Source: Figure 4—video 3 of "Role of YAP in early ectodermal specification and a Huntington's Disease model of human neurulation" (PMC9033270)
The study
The authors grow human embryonic stem cells on 500 µm circular micropatterns, where they self-organise into "neuruloids", a culture model of human neurulation. They follow YAP, a transcription coactivator controlled by the Hippo pathway, in normal (WT) cells and in isogenic cells carrying a Huntington's Disease (HD) mutation (56 CAG repeats in HTT).

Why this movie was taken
It is the close-up of an HD colony, to be set against similar movies of WT colonies. The cells had 3 days of neural induction (SB431542 + LDN193189), then SB431542 + BMP4. Green is GFP fused to the cell's own YAP, so it reports YAP amount and location. The line also carries a red nuclear marker (H2B-mCherry), shown in the companion Video 2 of the same region but not here. Single panel, live fluorescence, part of one colony; by the caption, 18 to 24 h after BMP4 was added. Frame interval and scale are not stated, and no clock is printed in the two frames seen.

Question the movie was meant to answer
How do the level and location of YAP in HD cells behave over this period after BMP4, across the colony and within single cells?

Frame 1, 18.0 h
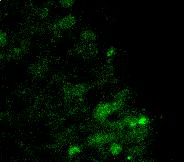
YAP is the output of the Hippo pathway in this colony of HD human ectodermal cells. In other systems, active LATS kinases phosphorylate YAP, which is then held in the cytoplasm or degraded (PMC7100553); when LATS is restrained, by cell spreading or tension for example, YAP enters the nucleus and works with TEAD factors. Three days of TGF-β and BMP inhibition have pushed these cells toward neural ectoderm. BMP4 now steers some toward non-neural fates, typically from the colony edge inward. The movie asks how much YAP HD cells hold during this choice, and where.

At 18 h YAP is already uneven from cell to cell. Most interior cells hold little, while scattered cells and a group near the free edge hold more. The higher level is not a continuous rim. In the companion H2B view of the same cells, the bright bend of the group covers two nuclei with roughly 2.5 and 1.8 times the YAP around them, so YAP has entered these nuclei, while an edge nucleus right beside them holds no more than its surroundings. The dark pocket beside the group could be a YAP-poor nucleus or a gap. The most intense spot at the margin sits on compact, condensed chromatin and is better read as a dying cell than as strong YAP activation. The hours follow the caption and may understate the time between images.

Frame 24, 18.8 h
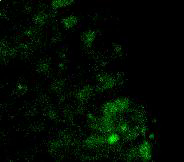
The HD cells keep the same uneven YAP pattern while moving and changing shape within it. The YAP-rich group near the free edge persists, but rearranges from a compact bend into a broader arc, and the interior stays low with scattered moderate cells. A regional difference that outlasts this reshuffling suggests that local conditions or cell state hold YAP up there, though which one is unknown. Overall YAP does not rise over this interval. The companion H2B view places two nuclei in the top of the arc, each brighter than its surroundings, and a YAP-poor nucleus just outward of them, so neighbouring edge cells differ in nuclear YAP.

The dark pocket did not last, so a stable YAP-poor nucleus now seems less likely than a transient gap or YAP-poor cell between neighbours.

The most intense spots are short-lived. The one at the margin stretched over a row of condensed chromatin pieces and then dimmed, the upper marginal one faded with small specks nearby, and a new one inside the group's lower border lies on a compact chromatin body. Dying cells or their fragments fit better than lasting YAP activation.

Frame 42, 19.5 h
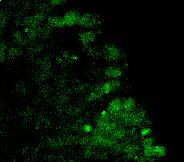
The HD cells now hold visible YAP along more of the colony's free edge, while much of the interior stays lower. YAP in the outermost cell row has about doubled since 18.8 h and risen more modestly farther in, while the H2B signal in the companion view is steady. A change of focus or of cell number is therefore an unlikely main cause, and YAP accumulation, for example through weaker Hippo restraint where cells have fewer neighbours, becomes plausible, though that mechanism is a guess. The YAP-rich group has changed from an arc into a broader, fuller patch. H2B shows that the two rounded lobes at its top are nuclei and that the short row of positive cells along the edge is also made of nuclei.

In that row a nucleus condensed and two compact chromatin bodies then lay apart, one of them YAP-positive, so a cell there probably divided.

At the lower margin, the bulge is an intact YAP-positive nucleus with a body of clumped, fragmented chromatin beside it, fitting a dying cell being squeezed out. The compact spot deeper in the colony also sits on condensed chromatin, so it is better read as a dying cell or fragment than as YAP activation.

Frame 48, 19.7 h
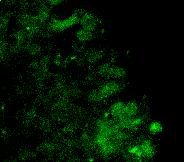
The YAP-rich HD cells keep their regional pattern while rearranging between images. The two adjoining lobes at the top of the group persist, and the companion H2B view shows that each is a nucleus, holding about 2.5 to 3.5 times the YAP of its surroundings. YAP is therefore concentrated in these nuclei. Below them, on the inner side, a broad YAP-positive patch does not follow the nuclei, so it is probably cytoplasmic YAP or cells at another depth.

Farther along the edge, the smooth elongated patch is a single elongated nucleus with more than four times the YAP around it. Another edge cell nearly faded; the compact chromatin that lay there also left, so the loss fits movement after a probable division better than YAP decay. YAP along the edge as a whole did not fall.

At the margin, a bright, round body now lies just outside the group. Its chromatin is broken into bright clumps, as in a dying cell, so mitotic rounding does not fit and detachment or extrusion of a dying cell does. The lower bulge has drawn back inward, leaving the intact nucleus there. The bright spot deeper inside has gone, again fitting a mobile dying cell or debris.

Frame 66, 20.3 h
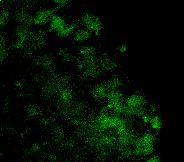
The HD cells in the YAP-rich group are changing neighbours while YAP there stays well above the interior. The two nuclei at its top have moved apart: the outer one stays a rounded patch with about three times the YAP around it, while the inner one now lines up with YAP-positive cells farther along the edge. A space poor in YAP has opened between the group and the margin. The companion H2B view shows a bar of condensed chromatin in its inner part and almost no chromatin nearer the margin, so it is partly a cell in division or dying and partly a gap. Motility and crowding explain these changes without new YAP synthesis, and overall YAP changed little.

The round marginal body moved slightly out, then back beside the group. Its chromatin stays clumped and fragmented throughout, so it is a dying cell still loosely held rather than one re-spreading or dividing.

Higher up the edge, the smooth elongated patch gave way to a rounded body with a tail, which H2B resolves into separate nuclei. A small YAP-positive body without chromatin now lies off the upper edge, probably a cell fragment. Deeper inside, one patch has brightened and lasted, but the interior as a whole stays low.

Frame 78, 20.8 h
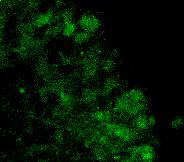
The HD cells in the YAP-rich group are packing together again at the colony edge. The rounded cell at its top has been joined by YAP-positive neighbours, first as an arch and then as a broad cluster, which the companion H2B view shows to span several nuclei. The outermost nucleus holds about three times the YAP of its surroundings. Outward movement of cells already holding YAP explains the cluster's shape, but YAP has also risen at the edge and farther in with no rise in H2B, so gain of YAP within cells probably contributes. The YAP-poor space near the margin has partly filled, so it was temporary.

A labelled body now lies well outside the colony. It carries the same clumped, fragmented chromatin as the dying body that sat on the margin, so that cell has most likely been shed. The small lobe left at the margin lacks such chromatin and may be a remnant or a neighbour. The YAP-positive speck without chromatin near the upper edge has also gone.

Higher up, the tailed body broke up into separate patches that match separate nuclei, the brightest with more than four times the YAP around it. One cell among them has its chromatin drawn into a short plate and is dividing. The persistent interior patch remains.

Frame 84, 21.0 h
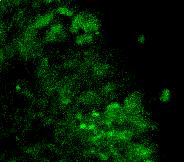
The HD cells in the YAP-rich group are still exchanging positions, while YAP stays highest in that region and has risen in the zone behind the edge. The broad cluster seen at 20.8 h has become two lobes with a notch between them, so that packing was temporary. The companion H2B view places nuclei in the outer lobe, while in the inner lobe the brightest YAP caps a large, mottled, unusually bright nucleus. Diffuse signal now joins the outer lobe to the margin, filling the YAP-poor space and absorbing the small lobe. Cells spreading or sliding together would explain this, but one step is too coarse to trace each cell.

Several compact bright spots have appeared along the group's inner border. Some lie on condensed chromatin and others do not, so they are probably a mixture of dying cells, fragments and bits of YAP-rich cytoplasm.

Farther up the edge, YAP-positive nuclei now partly ring a dark pocket with little chromatin, so it is a gap or thin cytoplasm between neighbours and not a YAP-poor nucleus. Two bodies lie outside the colony. One has clumped, fragmented chromatin and is probably the dying cell seen at 20.8 h; the other has YAP but no chromatin. Drift of shed cells and fragments fits both.

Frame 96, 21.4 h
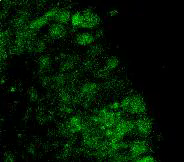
The HD cells near the free edge now resolve into more separate YAP-positive units. In the YAP-rich group, the diffuse signal along the margin has split into rounded patches with dim spaces between them, while the inner lobe lost its bright cap and spread into a mottled field. The companion H2B view shows that the marginal patches are nuclei holding two to three times the YAP of their surroundings. Not every nucleus does: a large one just behind them, with bright mottled chromatin, contains less YAP than the space around it. Exclusion from condensing chromatin would fit, since in other cells YAP leaves chromosomes at mitosis (PMC7486942), but a cell starting to die could look similar.

Farther up the edge, the dark pocket opened into a cleft and stayed open. It separates YAP-rich nuclei, with about four times the YAP around them, and is itself poor in chromatin. Between the two regions, one moderately labelled nucleus shifted steadily outward, probably a cell moving to the edge with YAP it already held.

The bright spots on the group's inner border faded, fitting mobile dying cells or fragments better than lasting YAP activation. The YAP-positive bodies outside also dimmed or shifted, again fitting drift. Much of the interior remains low, and overall YAP dipped slightly.

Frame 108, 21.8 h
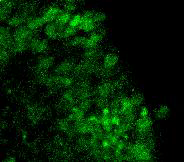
The HD cells show brighter YAP everywhere by 21.8 h, but the abrupt part of this rise is not yet good evidence of accumulation. Signal first weakened across much of the colony, then rose by about 1.7 times in one step, in edge and interior alike. The H2B signal of the same cells, in the companion view, did not change, so a shift of focus is an unlikely explanation. A change in how YAP was detected remains possible, as does a synchronous gain; the slower rise before it favours some real increase. The deepest interior brightened too but stays lowest, preserving the regional pattern.

In the upper edge group, one of the two nuclei beside the cleft condensed into a plate and two nuclei then lay near its position, so a YAP-positive cell has probably divided. Its YAP-positive surroundings bridge most of the cleft, leaving a small dark pocket.

In the YAP-rich group, the separate nuclei first blurred together, then a cluster of compact bright spots emerged. About half lie on condensed chromatin, so they are probably a mixture of dying cells, fragments and cytoplasm.

Just outside the margin, a faint lobe became a rounder, brighter body. Its chromatin is in bright clumps, so it is a dying cell or its fragments and not a protrusion.

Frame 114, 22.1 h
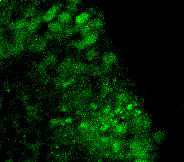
The HD cells hold the brighter YAP level seen at 21.8 h while the groups rearrange, so that rise was more than a one-frame flicker. H2B is again unchanged, which argues against a lasting focus change; altered YAP detection cannot be excluded. The deep interior remains the lowest.

Farther up the edge, merged YAP-positive cells now resolve into several oval units, with the brightest standing apart from its neighbours and the dark pocket opening again. The brightest oval covers part of a nucleus with nearly three times the YAP of its surroundings, so its YAP is largely nuclear. The rounded cell on the edge between the two groups is a nucleus with about four times the YAP around it, and it barely moved, so not every marginal cell is equally mobile.

In the YAP-rich group, the compact bright spots were replaced by others, including one near the outer margin, while diffuse signal persisted around them. Only about half lie on condensed chromatin, so that turnover fits moving fragments and cytoplasm as well as dying cells, better than stable YAP activation.

The body outside the margin is gone from its place, and a fainter one with the same clumped chromatin lies farther along the edge, so the shed dying cell has most likely drifted.

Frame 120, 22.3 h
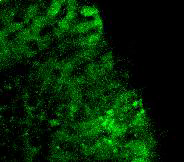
The HD cells keep their regional YAP pattern while a cell in the upper edge group divides. The companion H2B view shows its chromatin lined up as a thin, bright plate just inside the edge, and YAP there is only slightly stronger on the plate than around it. In other cells too, YAP leaves condensed chromosomes during mitosis (PMC7486942), so division releases nuclear YAP into the cell. Just above it lies a flattened, interphase nucleus with about three times the YAP of its surroundings. The signal that curves along the edge from it has no chromatin under it and is probably cytoplasmic YAP in the dividing cell or a neighbour. The dark pocket it encloses holds little chromatin, so it is not a YAP-poor nucleus. Nuclear YAP in the neighbouring ovals therefore stands; the solid shapes were lost partly because a cell divided.

The rounded nucleus between the edge groups has lost its outline, so its distinctness was brief.

In the YAP-rich group, scattered compact spots gave way to a more continuous bright band, while a few remain at the margin beside condensed chromatin. The dying body outside has nearly faded in both labels, consistent with drift or loss of focus. The deep interior stays lowest.

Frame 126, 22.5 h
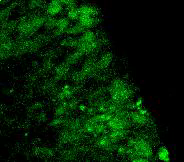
The dividing HD cell in the upper edge group has probably finished mitosis, and YAP is back in the daughters' nuclei. Where the chromatin plate lay at 22.3 h, the companion H2B view now shows two decondensed nuclei, one on each side of its position along the edge, each with about twice the YAP of its surroundings. They form the lower lobe of the compact two-lobed body and the rounded patch below it; the upper lobe is the older, YAP-rich neighbour. This fits the release and re-entry of YAP known at mitosis in other cells (PMC7486942), although one step is too coarse to follow it. The dark pocket filled as the nuclei took up that space.

Between the groups, an oval nucleus is distinct again near the edge, and a broader patch has emerged nearer the lower group. In that group, the bright band split into patches and scattered compact spots, so its crowding was brief. The spots at the margin persist beside condensed chromatin. Overall YAP is about level, and the deep interior stays lowest.

A bright, compact body now sits just outside the lower margin. Its chromatin is broken into clumps, so it is a dying cell, though its release from the colony was not captured.

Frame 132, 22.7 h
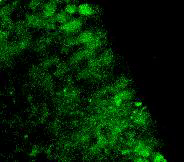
The HD cells in the upper edge group have pulled apart into compact ovals, while the regional YAP pattern holds and the deep interior stays lowest. The two-lobed body is now one tight, bright oval at the margin, with another oval farther in and below it, across a dark space. The companion H2B view shows an ordinary nucleus in each and in the rounded patch below, so the lobes were separate cells that moved apart. Each nucleus holds roughly two to four times the YAP of its surroundings, which makes YAP in these cells mainly nuclear.

In the lower group, most inner compact spots have given way to diffuse YAP signal around small dark pockets, either gaps or YAP-poor nuclei. Loss of so many spots at once fits mobile fragments or a small change in the imaged layer better than YAP leaving those cells. One marginal spot remains, so it outlasts them; it lies against condensed chromatin.

The body outside the lower margin now lies closer to the colony, against the group's border. Its chromatin is still clumped, and a second cell just inside the margin shows the same broken chromatin with little YAP. The body is therefore a loosely attached dying cell, and more than one edge cell is dying here.

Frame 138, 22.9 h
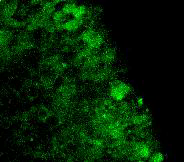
The HD cells in the upper edge group have drawn together again. The bright marginal oval has shifted inward or been replaced by a neighbour, and YAP-positive patches now nearly ring a dark pocket, so the separation at 22.7 h was brief. The ring is built from several nuclei, each about as large as the earlier ovals, which favours neighbours around a small gap or YAP-poor space over one cell with a YAP-poor nucleus.

At the top of the lower group, a bent patch has become a fuller, rounded body with dim space around it. The companion H2B view shows one oval nucleus there with smooth, uncondensed chromatin and nearly three times the YAP of its surroundings. The cell has therefore not rounded up for division; YAP is concentrated in and around its nucleus. Below it, dark pockets have filled and others opened, suggesting gaps or slight changes in the imaged layer.

The small marginal spot persists, only reoriented, among pieces of condensed chromatin. The body at the lower margin stays beside the group with its chromatin still clumped, as expected of a dying cell loosely held there. Overall YAP is level, and the deep interior remains the lowest.

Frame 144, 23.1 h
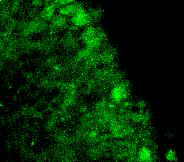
The HD colony sheds a dying, YAP-positive body at its lower margin. The body beside the group at 22.9 h now lies beyond the edge across a clear dark space, with its chromatin in bright clumps. A second fragmented body lies beside it with chromatin but little YAP, so YAP is not a constant mark of shed cells. The bright rounded cell just inside the edge is different: it has an intact nucleus with more than twice the YAP of its surroundings.

YAP also rises again, by about a fifth at the edge and in the zone behind it, with H2B unchanged.

The rounded body atop the lower group stays in place, but its YAP signal is now concentrated in a compact core with a fainter outer flank. The companion H2B view shows that the core overlies an uncondensed nucleus, so it has not divided, and the flank holds no clear nucleus and is probably cytoplasm. The long-lived marginal spot has gone, leaving condensed chromatin there and a dark pocket beside diffuse signal.

In the upper group, the ring has opened into an arch ending in a bright oval, which is also a nucleus, supporting separate neighbours around a temporary space. The deep interior brightens slightly but remains the lowest.

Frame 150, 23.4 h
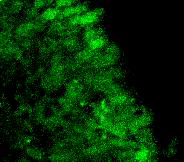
The YAP-rich rounded cell at the top of the lower HD group has lost its bright core, probably because it entered division or moved away. The companion H2B view now shows a thin, straight bar of condensed chromatin slightly below the site where a smooth nucleus lay before, with a dimmer, broader YAP patch over it. Mitosis would spread nuclear YAP through the cell in this way, which fits better than degradation. No daughter pair is visible yet, so a condensed, squeezed or dying nucleus cannot be excluded. On the group's inner side, a narrow, angular YAP-positive streak has appeared beside dark spaces, probably a cell squeezed between neighbours. A dark pocket near the margin holds almost no chromatin, so it is a gap or thin cytoplasm.

In the upper group, the arch has become roughly parallel elongated patches, its bright oval now stretched toward the edge. Just below, signal has concentrated into a compact oval, which is a nucleus with about twice the YAP around it.

The body outside has faded to a diffuse YAP remnant around clumped chromatin, fitting drift, loss of focus or breakdown of the dying cell, while the intact YAP-rich nucleus inside the margin stays. YAP in the edge and deeper zones holds its higher level.

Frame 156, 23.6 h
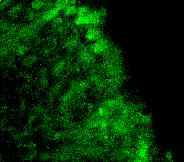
The HD cells along the upper edge are resolving into a chain of YAP-rich nuclei, as YAP in the outermost row rises by about a fifth with no rise in H2B. The parallel elongated patches have shortened into a blocky, lobed cluster at the margin. Just below, the single compact oval and its dimmer neighbour are now two rounded patches of similar brightness. The companion H2B view shows an ordinary nucleus in each, with about twice the YAP of its surroundings, and both were already present at 23.4 h, so neighbouring cells moving apart fit better than division. Between the edge groups, a broad haze farther in has narrowed to a small oval, while diffuse signal fills the margin more evenly and extends beyond the nuclei, so part of the gain is cytoplasmic.

In the lower group, the angular streak has shortened to a small spot, so any squeezing was brief. The condensed chromatin bar at its top is gone, and the outcome for that cell is unclear. The dark pocket near the margin has filled, so it was temporary. The intact nucleus inside the lower margin has stretched along the edge, as a single cell flattening there would. The small compact body outside still carries clumped chromatin, as a dying cell would. The deep interior remains the lowest.

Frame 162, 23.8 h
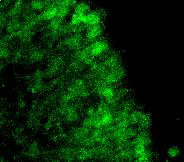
The HD cells in the lower group are regrouping around a dark space while YAP stays high near the edge. The arch along the group's top has broken up: one bright patch now sits on its inner side, and a compact one lies above it, toward the margin. The compact one has no distinct nucleus under it in the companion H2B view, so it is probably YAP-rich cytoplasm or a cell partly out of the imaged layer. Neighbours moving apart would explain this without new YAP, and overall YAP is level. The dark space between them and the dimmer inner cells persists, though its outline shifts. The small oval farther in has dispersed, so it was no lasting YAP-rich nucleus.

In the upper group, the blocky cluster has become branched and joined the first rounded patch below it. The second stays separate as a brighter, tilted oval. Both remain ordinary nuclei with about twice the YAP of their surroundings, further supporting independent neighbours over a dividing pair.

The body outside is now rounder and brighter, but its chromatin is still in clumps, so it remains a dying cell and its earlier fading was partly focus or drift. The elongated nucleus inside the lower margin remains, and the deep interior is still the lowest.

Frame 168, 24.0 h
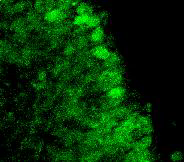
The HD cells along the upper edge have separated into a chain of compact YAP-rich nuclei. The companion H2B view shows an ordinary nucleus under each bright oval, including the compact patch above the lower group that has shifted outward to the edge, with about 1.6 to 2.8 times the YAP of its surroundings. Nuclear YAP is therefore clear in these cells, although diffuse YAP between nuclei has also risen. The first rounded patch has pulled free of the branched cluster, so that joining was brief overlap or contact. The second persists but has changed tilt.

In the lower group, the bright inner patch has dispersed and signal now arches around a pocket near the margin with almost no chromatin, a gap or thin cytoplasm and not a YAP-poor nucleus. The elongated marginal cell has become diffuse, fitting re-spreading or defocus. The body outside has dimmed but stays nearby, its chromatin still clumped as in a dying cell.

By 24 h, YAP here is about four times its 18 h level, in the outermost row, in the zone behind it and in the still-dim deep interior, while H2B fell slightly. This HD colony therefore keeps a persistent bias of YAP toward the edge while its overall level climbs, despite constant local turnover.

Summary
Hippo signalling sets how much YAP a cell keeps and whether it enters the nucleus. In these HD ectodermal cells, captioned 18 to 24 h after BMP4, YAP climbs about fourfold. At 18.0 h only scattered cells and a group near the lower free edge hold clear YAP. From 19.5 h more edge cells do, and by 20.8 h the zone behind the edge follows. Around 21.8 h the signal jumps about 1.7-fold everywhere and stays up, then rises more slowly to 24.0 h, when a chain of YAP-rich nuclei lines the upper edge. The deep interior rises too but remains dimmest.

The companion H2B view of the same cells settles much of what YAP alone cannot. Many bright ovals are nuclei, at least one upper edge cell divides (22.3 to 22.5 h), and the main bodies shed at the lower margin have the broken chromatin of dying cells. Meanwhile cells rearrange and spaces between them open and close from one image to the next.

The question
Across the colony, YAP rises while keeping its edge bias (18.0, 20.8, 22.1, 24.0 h). H2B stays level or falls slightly, so focal drift or crowding cannot explain the rise. Changed YAP detection could explain the sudden 21.8 h jump, but the gain continues before and after it.

Within single cells, many edge nuclei hold roughly 1.6 to 4.6 times the YAP around them, beside neighbours with no enrichment. YAP also rises between nuclei, so the gain is not simply import. These ratios are approximate because faint signal is clipped.

Wider quadrant movies show YAP rising about 2.8-fold over the same image numbers in one WT and one HD colony. The rise is therefore not specific to HD, and two colonies cannot show an effect on its extent. Timing is uncertain: this close-up is the last 29 of 48 images of a quadrant captioned as 24 h, so it may span about 14 h, with half-hour steps.

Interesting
1. YAP gain includes a diffuse zone several cells behind the edge, besides the rim (23.1 and 24.0 h). Edge mechanics alone may not explain it; a spreading BMP response or crowding could contribute. High confidence in the pattern, low in the cause. Test: normalise YAP to H2B in z-stacks, with pSMAD1/5 staining, and alter BMP4 dose or contractility.

2. Neighbouring edge nuclei differ strongly in YAP, and division resets it: around the chromatin plate at 22.3 h YAP is nearly even, and the probable daughters are enriched again at 22.5 h. In other cells such resets precede YAP target transcription (PMC7486942). High confidence in the differences, moderate in the reset. Test: track nuclei every minute or two with a YAP target reporter.

3. Dying cells with fragmented chromatin are shed at the lower margin (19.7 to 20.8 and 22.5 to 24.0 h), some with YAP and some with little. YAP differences can set winners and losers in stem-cell competition (PMC12905497), but nothing here shows competition. Confidence in dying cells is high, in competition very low. Test: image a caspase reporter in WT, HD and mixed colonies.

